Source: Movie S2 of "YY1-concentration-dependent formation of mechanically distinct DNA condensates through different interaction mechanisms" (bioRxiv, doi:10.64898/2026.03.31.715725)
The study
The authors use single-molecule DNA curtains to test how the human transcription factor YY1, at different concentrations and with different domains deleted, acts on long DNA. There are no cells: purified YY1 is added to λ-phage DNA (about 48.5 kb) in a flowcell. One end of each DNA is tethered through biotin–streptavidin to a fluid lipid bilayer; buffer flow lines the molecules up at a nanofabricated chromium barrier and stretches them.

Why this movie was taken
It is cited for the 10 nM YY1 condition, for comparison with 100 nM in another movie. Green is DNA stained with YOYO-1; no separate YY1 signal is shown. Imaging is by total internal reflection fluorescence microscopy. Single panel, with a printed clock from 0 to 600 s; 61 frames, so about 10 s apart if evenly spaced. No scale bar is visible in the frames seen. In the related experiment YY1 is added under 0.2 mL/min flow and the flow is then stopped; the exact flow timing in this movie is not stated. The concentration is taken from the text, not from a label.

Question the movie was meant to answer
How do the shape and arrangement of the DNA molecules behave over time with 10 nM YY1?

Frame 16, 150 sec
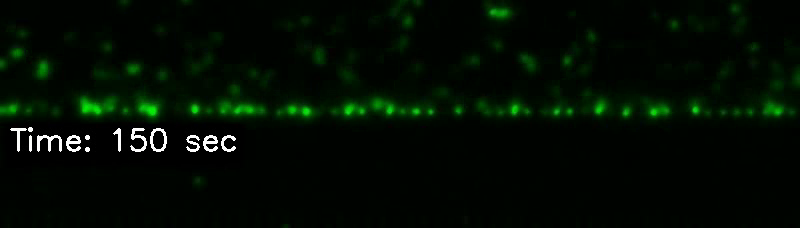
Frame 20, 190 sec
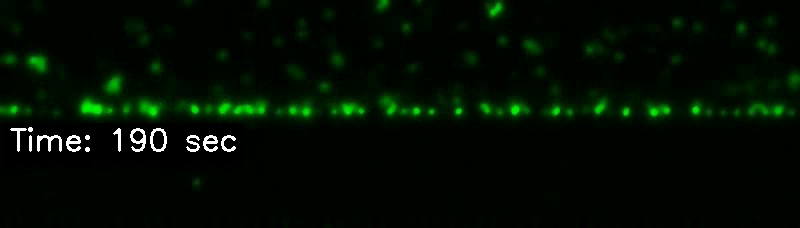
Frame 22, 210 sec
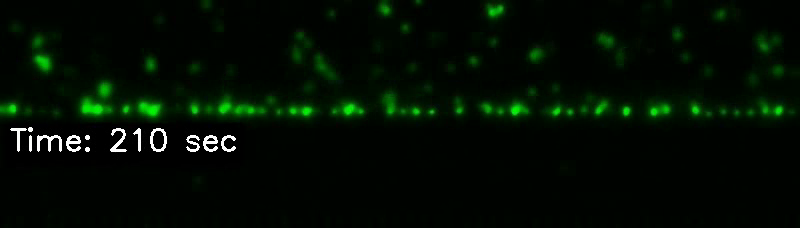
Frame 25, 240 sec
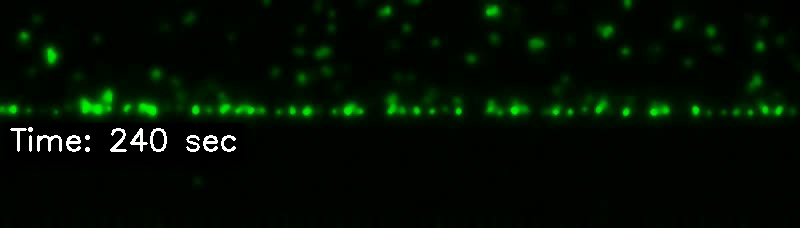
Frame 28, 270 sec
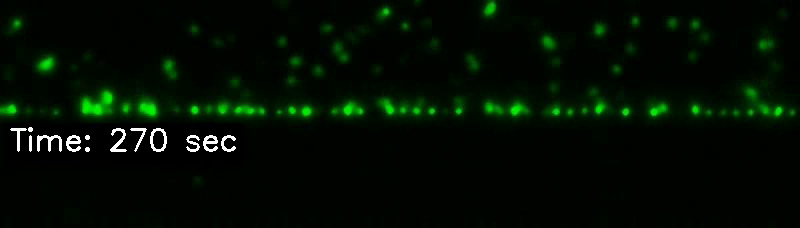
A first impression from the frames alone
Condensed DNA particles slow markedly, and at least one switches from wandering to pinned. Seen: upstream particles move about half an anchor spacing per 10 s at 130-200 s but about a sixth at 440-600 s (earlier measurement). The left body wanders until about 430 s, then keeps its centre nearly fixed while its outline still tilts, as if held at one point. It gains no visible partner then. Known: a particle with several lipid anchors has more drag, and DNA can stick to bilayer defects. Inference: beyond joining, YY1-coated DNA may gradually gain attachments to the surface, or DNA-bound anchors may be gathered together. This would slow encounters and could freeze the system before it clusters. Bilayer ageing or fading residual flow are alternatives.

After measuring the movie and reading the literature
Some YY1-coated DNA clumps lose mobility on bilayer
In one movie with 10 nM YY1, 8 of 17 long-followed DNA clumps changed during ten minutes from wandering over the lipid surface to moving much less, three of them without a detectable gain of DNA; why they slow, and whether YY1 matters, is untested.

The cause could not be tested: no YY1-free movie, lipid recovery measurement or anchor label was available. The slowing itself is real in this one movie.

When flow stops, λ-DNA bearing 10 nM YY1 recoils and forms bright bodies that wander on the bilayer. Their median 10-s step falls from about 6 px to 1.7-1.9 px (anchor spacing 14 px), and a measure without track linking agrees. Bright bodies alone fall from 3.3-4.0 to 1.4-1.5 px, and tracks slow individually after allowing for brightness. The left body's mean-square step drops from 49.6 to 2.8 px² near frame 45 without gaining fluorescence. It still creeps, so 'pinned' is too strong at first.

Of 17 long tracks, eight slow significantly, none speeds up, and nine show no change. Five of the eight gained 18-78% fluorescence, one by visible pairing; three gained none. Of these three, one still diffuses late, and among the five, one early record is probably an identity error. Two bodies therefore give the clean case.

Stage motion, localisation error and shared flow do not explain the change. But the image defocuses at frames 42-44, just where the population step falls; bright bodies show no detectable trend before it, and three of eight change points, including the left body's, lie within three frames. Five lie earlier. A disturbance may have contributed. At 100 nM (Movie S1) the within-track slope includes zero, so the finding does not clearly repeat.

The leading account, an inference, is that single bodies gain attachment to the surface at different times, through merging or through adhesion. Rough mobilities (0.005, then 0.0005 µm²/s, using the Fig. 2A scale bar) lie far below the 0.49 µm²/s of short bilayer-bound DNA, so these bodies may already drag before slowing. Growth alone, a disturbance and local bilayer defects remain open.

In the passages and Figs 2-5 I read, the preprint does not report motion of whole condensates; its 'immobile' DNA is an internal pattern. The nearest opened paper, PMC10009747, already shows DNA losing mobility on bilayers as it condenses, and switching between free and restricted motion even without a condensing agent. PMC8517973 shows that drag adds with tether number. What is left as new is the YY1 case and two or three bodies slowing without measurable growth. A matched movie without YY1, with lipid recovery measured early and late, would decide it.

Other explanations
(a) Merger and growth alone: fits 5 of 8 (intensity x1.18-1.78), not 3 of 8; the left body wandered about 170 s at near-constant intensity first. 0.2.
(b) Disturbance near 420 s (refocus, flow or stage, or altered frame interval): the defocus coincides with the population step and 3 of 8 change points lie within 3 frames of it, including the left body's. Against: 5 of 8 lie earlier (frames 25-39), and barrier-strip decorrelation is steady (0.052, 0.049, 0.048, 0.045), against a shorter interval. 0.2 as main cause.
(c) Bilayer ageing or growing defects: staggered times and one body still moving late (433,40; MSD 46 px2) speak against uniform loss of fluidity but not against local defects, which overlap with the leading account. 0.15.
(d) Fading flow: contradicted, shared motion about zero in all three windows.
(e) Tracking bias: inflates early steps of dim bodies (e.g. 555,93); it does not explain the left body or the linker-free result.

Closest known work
PMC10009747 (opened) is nearest: DNA and nucleosomes on supported bilayers with spermine, HP1alpha or Ki-67. Same: condensation turns mobile DNA into bright immobile puncta with near-complete loss of mobility; single trajectories switch between free and restricted states, 28% of them multi-state even before the condensing agent. Different: ~230 bp DNA, other agents, 60 s tracks. Left as new: the YY1/λ-DNA case, and 2-3 bodies that slow with no detectable gain of DNA; since switching without condensing agent is already published, even this is modest.
PMC8517973 (opened): friction of bilayer-tethered vesicles adds with tether number; supports the mechanism in principle.
Not opened, seen in search only: PMC12175710, PMC10195810 (DNA curtains), PMC10217107 (simulated polymer subdiffusion on bilayers).

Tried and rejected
Residual flow; better localisation after refocus; stage drift; change of particle mix as sole cause; one common stop time for all tracks; hidden change of frame interval, argued against but not excluded. A per-particle ensemble table failed with an index error and is not used. Not done: step-against-ramp test per track.

